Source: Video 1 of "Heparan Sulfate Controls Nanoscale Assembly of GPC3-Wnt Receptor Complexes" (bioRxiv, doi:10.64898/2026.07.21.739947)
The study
The authors examine how GPC3, a heparan sulfate proteoglycan held in the plasma membrane by a GPI anchor, is arranged and behaves in cultured human liver cancer cells, using super-resolution imaging, single-molecule tracking and photobleaching.

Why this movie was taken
It is an example from the photobleaching (FRAP) assay. A Hep3B cell with its own GPC3 knocked out was transfected with mCherry-GPC3 (red, shows where the tagged protein is; apparently the wild-type form) and imaged about 36 h later on a confocal microscope (63x, 594 nm laser). A rectangular region on the cell membrane was bleached with a short pulse at maximum laser power, then imaged. The cyan box presumably marks that region; it is not labelled. Single panel. The stated interval is 0.48 s; the printed clock (min:s) runs from 0:00 to 2:29. Scale bar 5 µm. The time of the bleach pulse is not stated.

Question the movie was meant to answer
What happens to the mCherry-GPC3 signal in the bleached membrane region over time, and over what time course?

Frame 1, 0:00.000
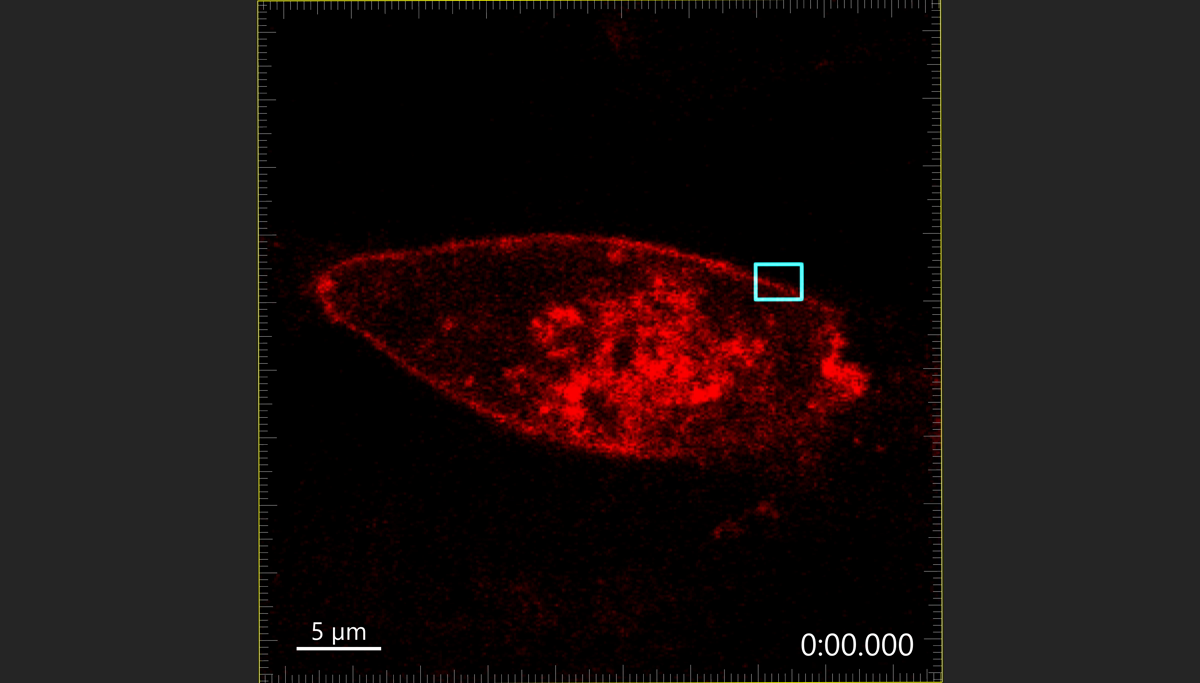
This Hep3B liver cancer cell, lacking its own GPC3, is making mCherry-GPC3 and has delivered part of it to the surface, where the signal traces a thin, nearly continuous line along the plasma membrane. GPC3 is known to enter the secretory pathway through the ER, where it receives its GPI anchor, and to gain heparan sulfate chains in the Golgi before reaching the surface. The anchor holds it only in the outer leaflet, with no cytoplasmic tail to grip the cytoskeleton directly, yet its chains, partner proteins or clustering could still slow it. The large, patchy internal pool is probably protein in ER, Golgi and endosomes, though no organelle marker confirms this. The bright mass at one end of the cell may be ruffled or folded membrane, or clustered protein.

The experiment will destroy mCherry fluorescence in a short stretch of membrane without removing the protein. Any return of signal must then come from unbleached molecules, either sliding in along the membrane or arriving by vesicle delivery; molecules that stay put would leave a lasting deficit.

For now, the membrane inside the box, about 3 µm long, still carries signal continuous with its neighbours, so this is most likely the pre-bleach state, and it serves as the reference for any later loss and recovery.

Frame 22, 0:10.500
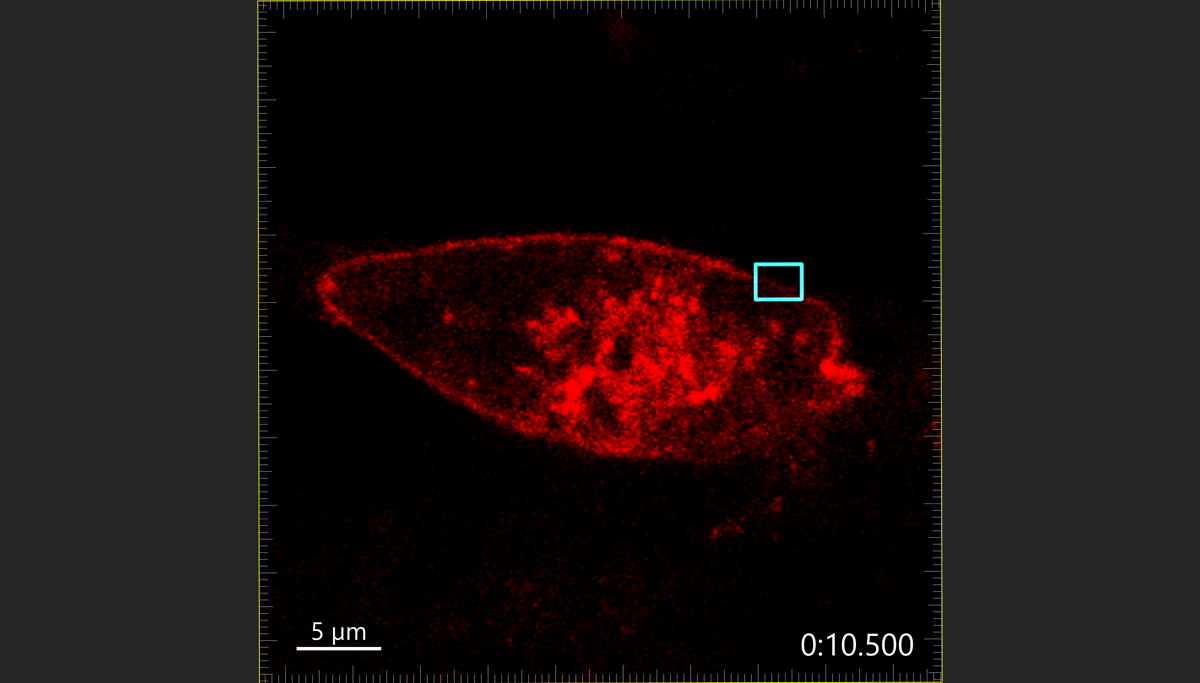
The bleach pulse has hit the boxed membrane, destroying mCherry fluorescence there: the GPC3 line inside the box falls to roughly a third of its strength by the very next image, at 0.5 s, while the membrane toward the cell's middle and the internal pool stay fluorescent. This confirms the first frame as the pre-bleach state. The dark GPC3 molecules are presumably still in place.

Fluorescent GPC3 is already returning. Over the next 10 s the line regains about a sixth of what it lost, too little to notice in any single frame but clear when several are averaged. The gain is spread along the stretch and no bright spot lands there, as expected if unbleached molecules slide in along the membrane. In COS-7 cells a simple GPI-anchored YFP diffuses at about 1.2 µm²/s and is roughly 90% mobile (PMC3325267); at that speed the centre of a 3 µm stretch would be half refilled within 2–3 s. GPC3 here is therefore slower, perhaps because of its chains, clustering or partners. It is too early to tell slow exchange from a fixed fraction.

Two small GPC3-bearing compartments, probably endosomes or carriers, now lie about 2.4 µm beneath the box.

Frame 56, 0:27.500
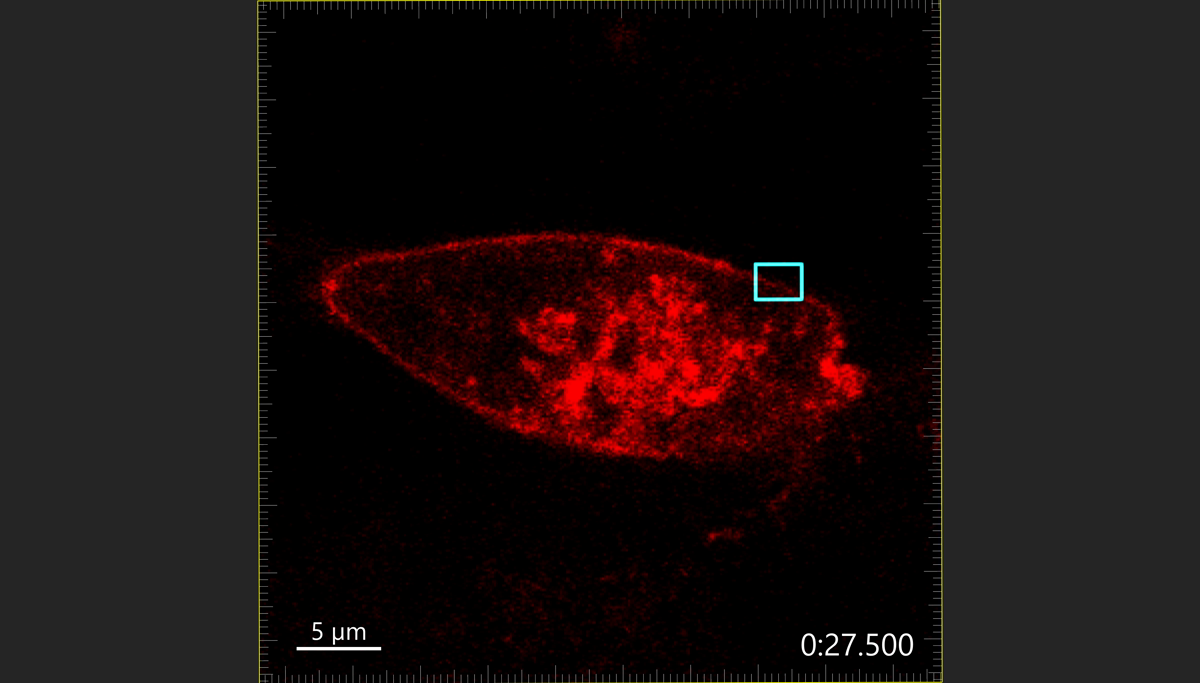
Fluorescent GPC3 keeps returning to the bleached membrane. About 27 s after the pulse the line in the box has regained nearly a third of the signal it lost, up from about a sixth at 10 s, and it reads as a more continuous trace, though still clearly dimmer than the membrane toward the cell's middle. That unbleached membrane holds its brightness, so the change in the box is a real exchange of dark for fluorescent molecules. If simple diffusion along the membrane were the only route, a centre still below half recovery now would imply roughly 0.1 µm²/s or less, about ten times slower than the simple GPI-anchored protein.

No bright spot arrives and spreads within the box, so nothing here points to vesicle delivery, though small vesicles could go unseen. One GPC3-bearing compartment beneath the box wanders back and forth and then shifts by under 1 µm toward the bright end mass, coming to about 2 µm from the membrane without reaching it; a second stays near 2.6 µm.

The internal pool stays bright while its patches change shape, as moving organelles would. A fixed fraction cannot yet be separated from slow exchange.

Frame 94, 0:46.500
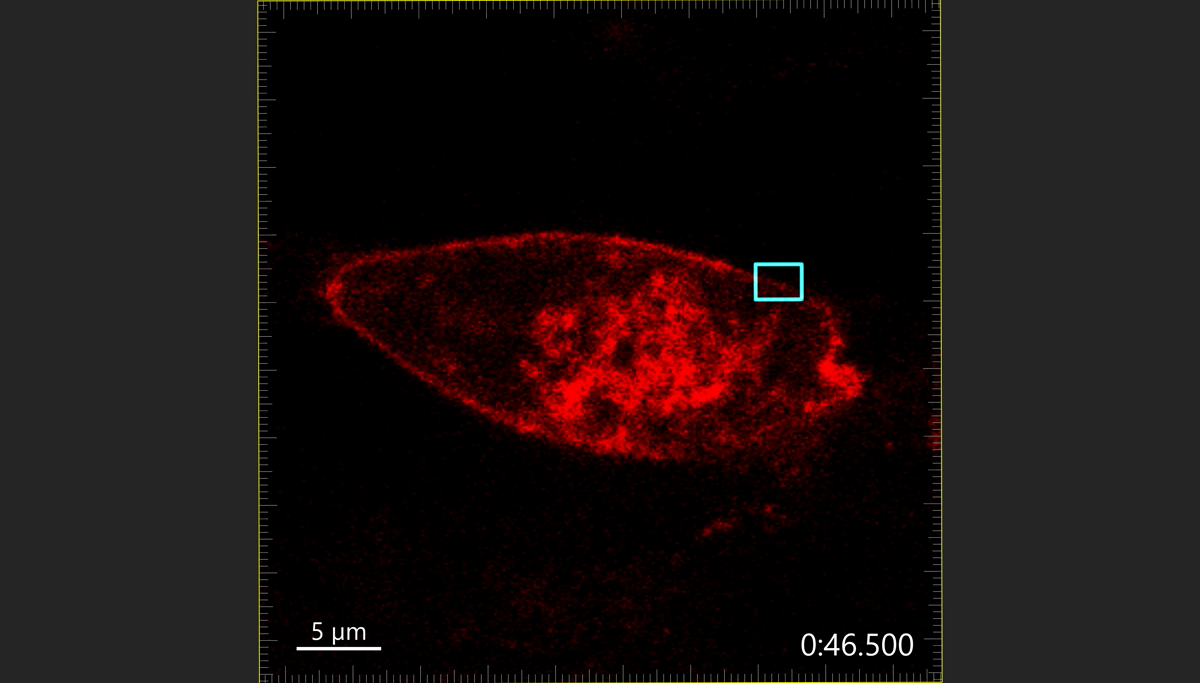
GPC3 in the bleached membrane has gained little further fluorescence since 0:27. About 45 s after the pulse the line has regained roughly a third of what it lost, so its return has slowed sharply after the first half minute. The membrane toward the cell's middle stays bright, so general fading from imaging cannot explain the deficit.

This could be an early, mobile share of GPC3 that has largely exchanged while other molecules are held in place, or the long tail of slow diffusion. With simple diffusion into a 3 µm gap, a centre still below half recovery would now imply about 0.05 µm²/s or less. That limit is too strict if the bleached zone is wider than the box, which seems possible because the membrane just beside it, toward the cell's middle, also looked dimmer straight after the pulse.

The internal pool keeps rearranging. The compartment that lay about 2 µm beneath the box at 0:28 moves deeper, to about 2.5 µm, and is lost from view by about 0:43. It is not seen fusing with the bleached membrane, so nearby intracellular GPC3 is not visibly refilling it on this timescale.

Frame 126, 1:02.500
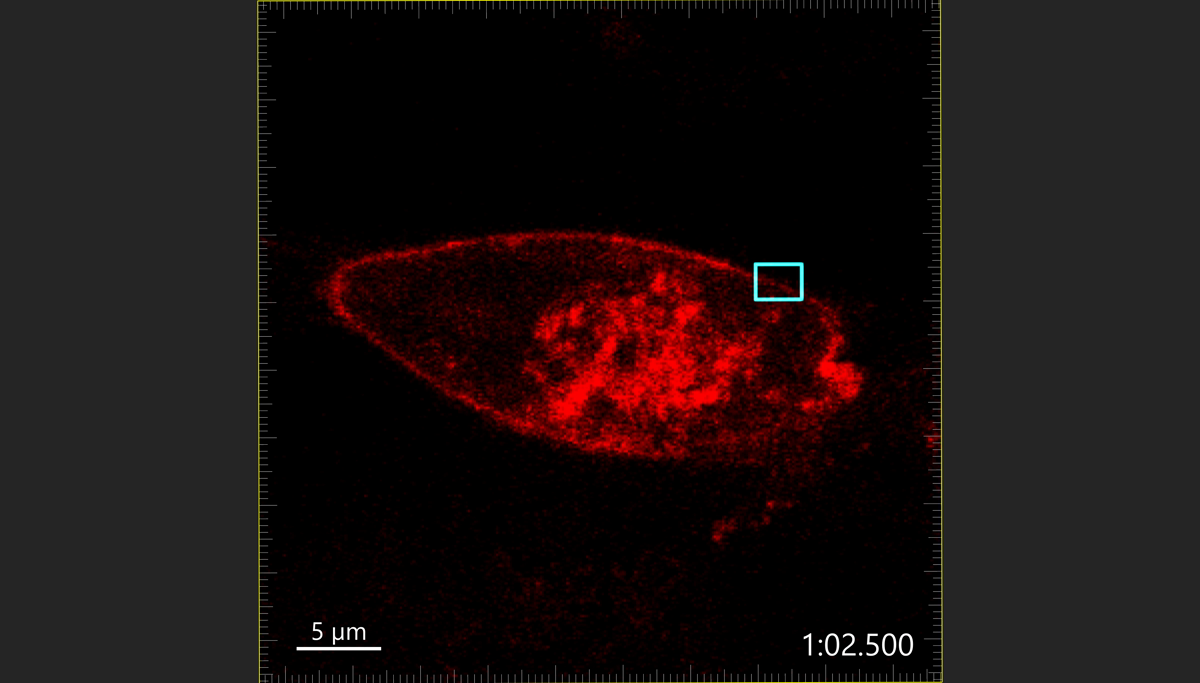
Fluorescent GPC3 is still creeping back into the bleached membrane. A minute after the pulse the line has regained somewhat more than a third of what it lost; the gain since 0:46 is small, but averaged over many frames it continues the upward trend, while unbleached membrane stays level. The line remains dimmer than the membrane toward the cell's middle. A slow, continuing return argues against a complete early plateau, but a fixed fraction could coexist with a slowly moving one.

A GPC3-bearing patch, probably an endosome or Golgi-derived carrier, extends from the internal arm to about 1.8–2 µm beneath the box from about 0:46, is brightest at 0:52–0:58, then fades by about 1:04. It never visibly reaches the membrane, and no burst of signal follows in the box, so it more likely moved out of focus than delivered its cargo. Lateral movement along the membrane remains the simpler source of the return, though delivery by vesicles too small to resolve is not excluded.

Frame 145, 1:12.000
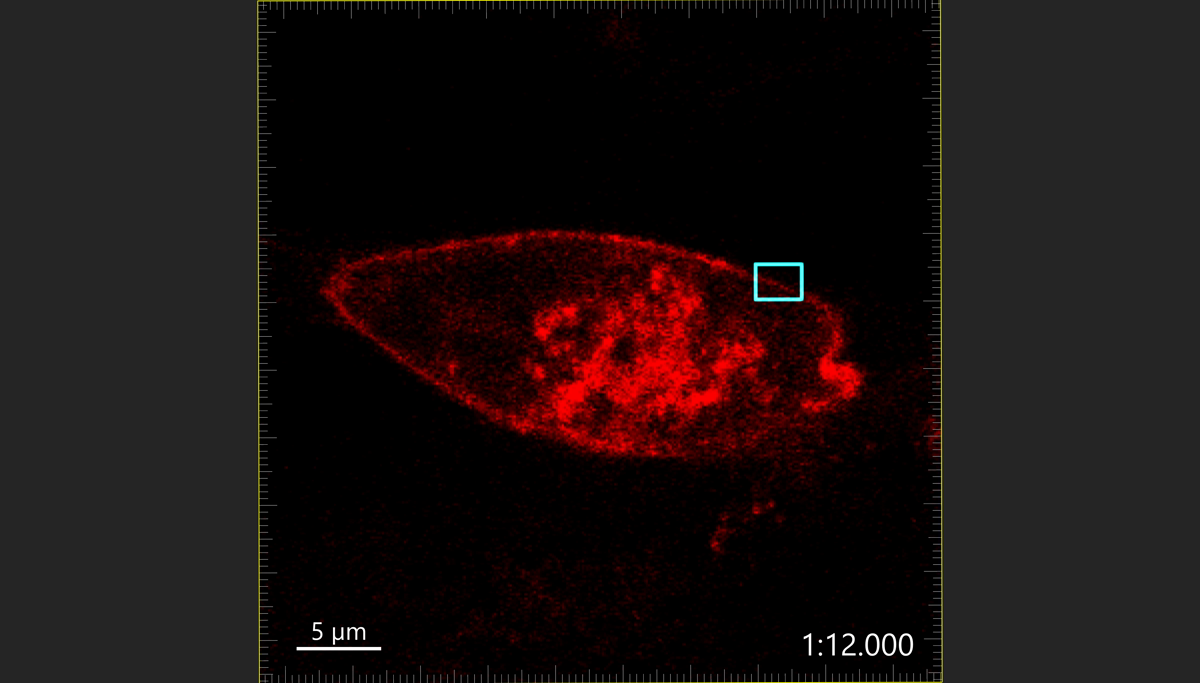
Fluorescent GPC3 fills the bleached membrane only partly. About 70 s after the pulse the line has regained between a third and two-fifths of what it lost, no measurable advance on 1:02, and it remains dimmer than the membrane toward the cell's middle. So a sizeable share of GPC3 here has exchanged with its surroundings within a minute, while the rest of the deficit closes slowly if at all. That fits a mixture of mobile molecules and confined or bound ones, although slow diffusion of the whole population is not ruled out.

The internal pool keeps its overall shape while individual patches and the dark gaps between them shift slightly, as organelles would. The carrier that came within 2 µm of the box is gone from view, and no patch reaches the membrane. The cell's far tip has changed from blunt to more pointed as it slowly draws in, so the edge is still moving or changing focus, and small brightness changes in the box could partly reflect that.

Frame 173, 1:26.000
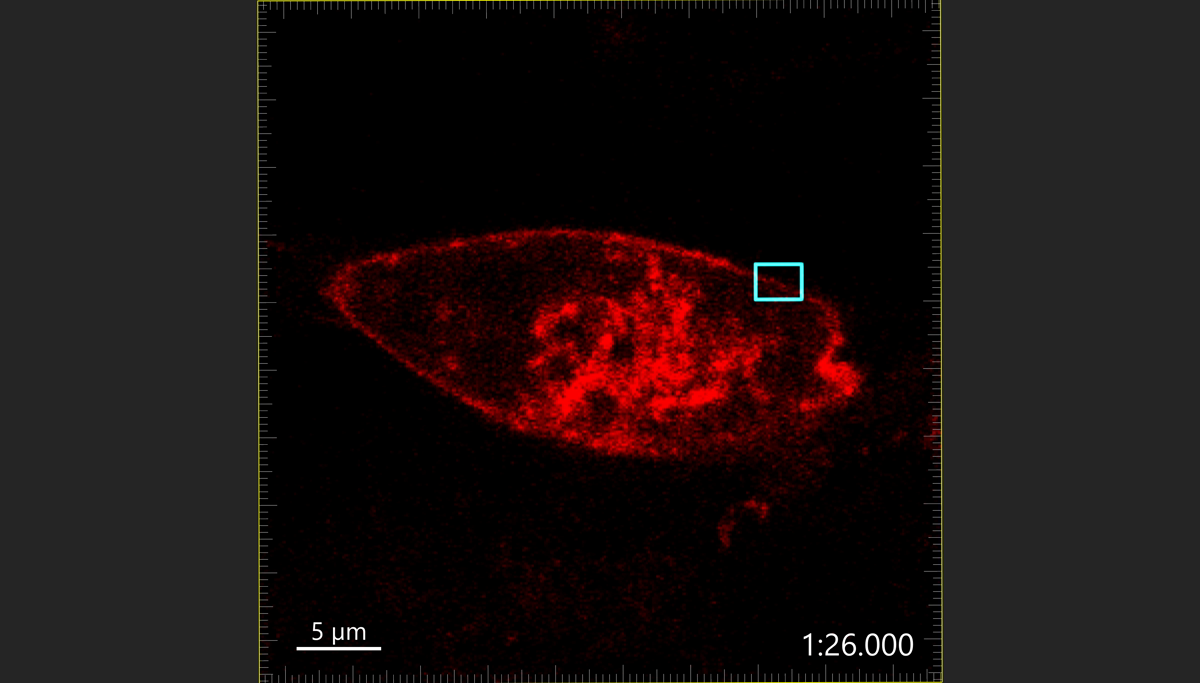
GPC3 in the bleached membrane has gained a little more fluorescence. About 85 s after the pulse the line, averaged over several seconds, has regained somewhat over two-fifths of what it lost; any single frame can look broken because the signal is weak. The gain appears along the whole stretch and not as a spot, which fits lateral exchange. The membrane toward the cell's middle keeps its brightness, as a large unbleached reservoir should.

The bleached stretch is still short of its starting level, so part of the GPC3 may be held or confined, although very slow diffusion also fits. If diffusion were the only route, a centre still below half recovery would now imply roughly 0.03 µm²/s or less.

The internal arm nearest the box loosens from compact patches into a more diffuse signal, probably organelles moving or leaving focus. No patch joins the membrane, so this large internal reserve provides no visible refill.

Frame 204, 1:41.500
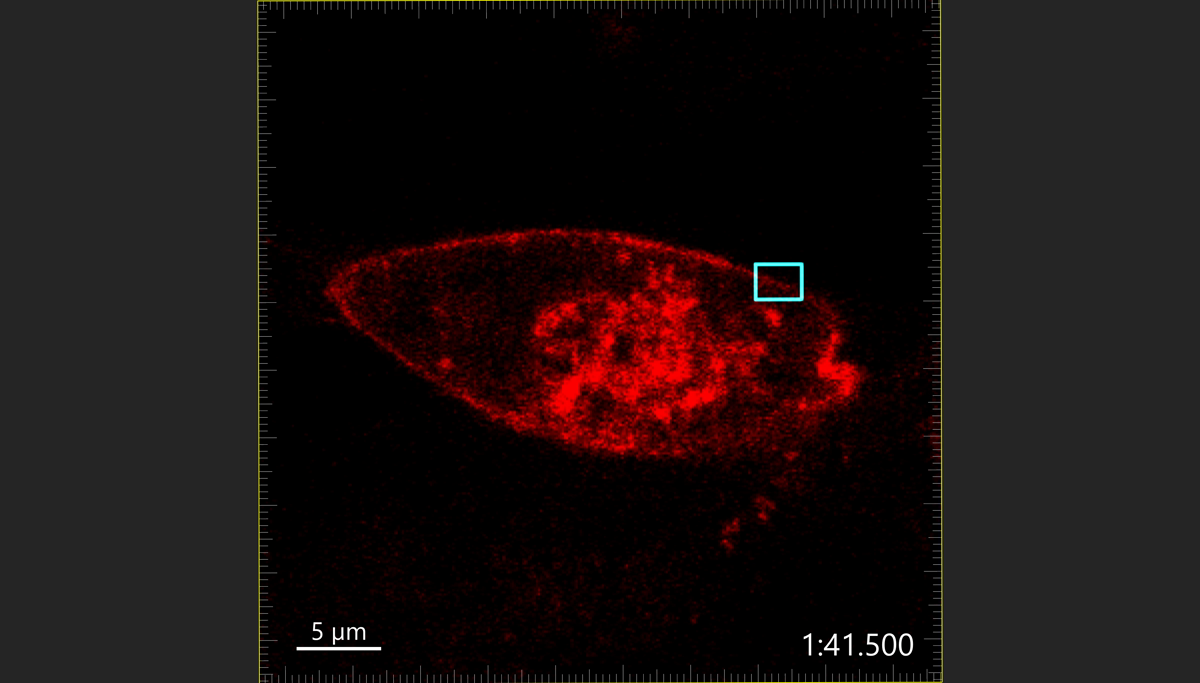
A GPC3-bearing carrier, probably an endosome or post-Golgi compartment, is moving toward the bleached membrane. It emerges from the internal arm nearest the box at about 1:28, some 3.2 µm from the membrane, becomes a compact bright patch by 1:31–1:34, and approaches by roughly 1.2 µm in about 12 s, slowing as it goes; at 1:41 it is still about 2 µm short. The directed shift could be transport on a microtubule, but at about 0.1 µm/s it is slow for sustained motor-driven runs, so tethered or actin-hindered movement, drift or rolling through the focal plane also fit. It does not fuse, so it has delivered nothing visible.

The bleached membrane meanwhile holds what it has regained, a little over two-fifths of the lost GPC3 signal about 100 s after the pulse, with no clear gain since 1:26. A return that is now nearly level fits a mobile population that has mostly exchanged alongside molecules that are held or very slow.

Outside the cell, the curved GPC3-positive strand becomes separate beads, perhaps a thin protrusion or retraction fibre shifting or breaking up.

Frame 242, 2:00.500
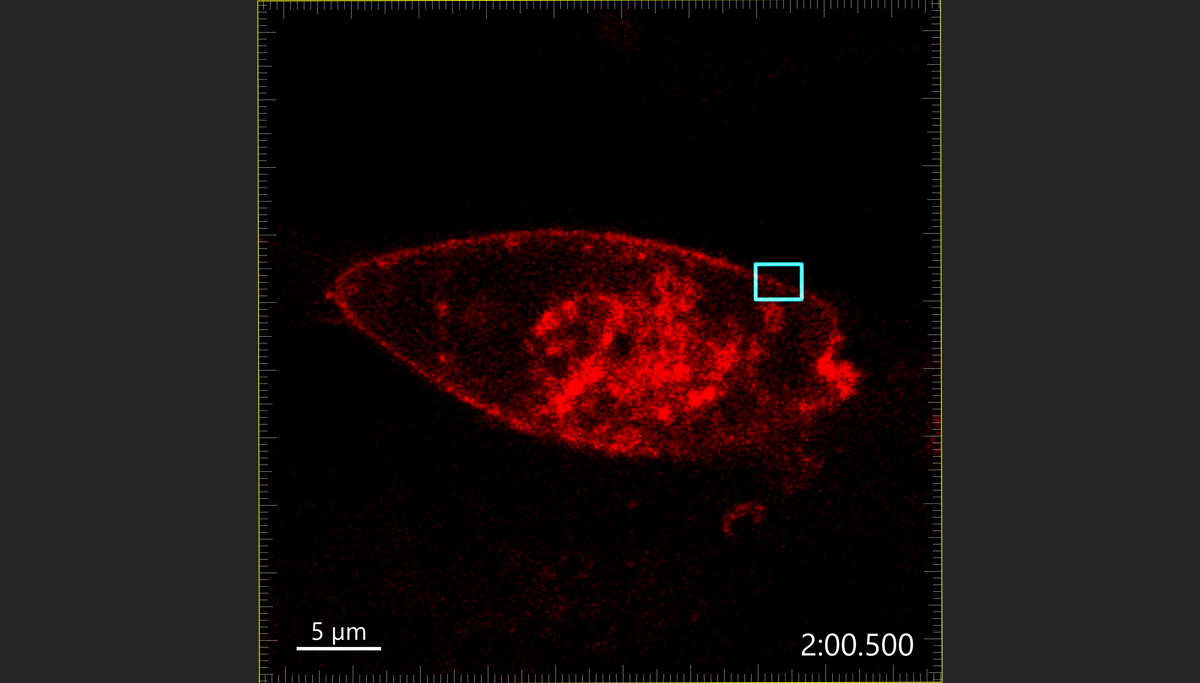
The GPC3-bearing carrier has changed shape without delivering its cargo. From about 1:52 the compact patch draws out into a hooked, tubule-like structure roughly 1.5 µm long, whose leading end edges to about 1.7 µm beneath the bleached membrane by 2:00 while its tail trails back into the cell. A tubulating endosome or a string of vesicles could look like this, as could an organelle tilting through the focal plane. No fusion or burst of signal follows, so its approach has slowed to a creep and has not become a completed trip to the surface.

Almost two minutes after the pulse, the bleached membrane still holds a little over two-fifths of the GPC3 signal it lost, the same as at 1:41, and remains dimmer than the membrane toward the cell's middle. The return has therefore flattened. A mobile share that has exchanged, plus a share held in place or moving very slowly, is the simplest reading. The membrane has also shifted outward by almost 0.2 µm since the start, so the box takes in more cell interior than before and its overall brightness overstates the membrane's recovery.

Outside the cell, the beads rejoin into a curved, continuous strand, more like a flexible protrusion or retraction fibre swaying through focus than one breaking up.

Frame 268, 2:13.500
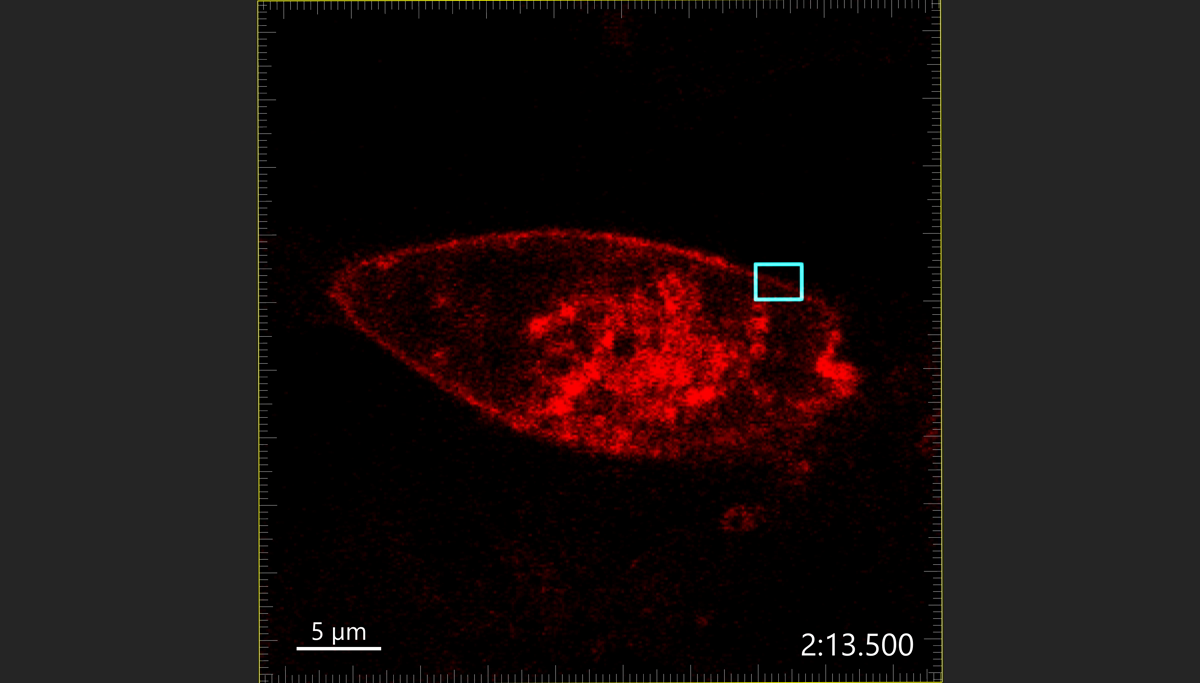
The GPC3-bearing carrier retracts instead of going on to the bleached membrane. From about 2:06 its hooked form becomes compact again, then it slips roughly 0.6 µm toward the cell's middle and slightly deeper, from about 1.7 µm beneath the membrane at 2:00 to nearly 2.5 µm by 2:13, where it joins a short row of bright patches along the internal arm. This could be an endosome or Golgi-derived compartment pulling back along a track, or vesicles lining up along one, though focus changes could contribute. Its return to compact form suggests a temporary elongation and argues against it dispersing.

More than two minutes after the pulse, the line in the bleached membrane is level, with about two-fifths of the lost GPC3 signal regained. With no visible delivery, the return most likely came from lateral exchange, and the lasting deficit fits a held fraction beside a mobile one. Diffusion alone, without a held fraction, would need roughly 0.02 µm²/s or less.

Outside the cell, the curved strand shortens, then looks ring-like, so it may be a looped fibre or a detached membrane vesicle rather than a simple swaying strand.

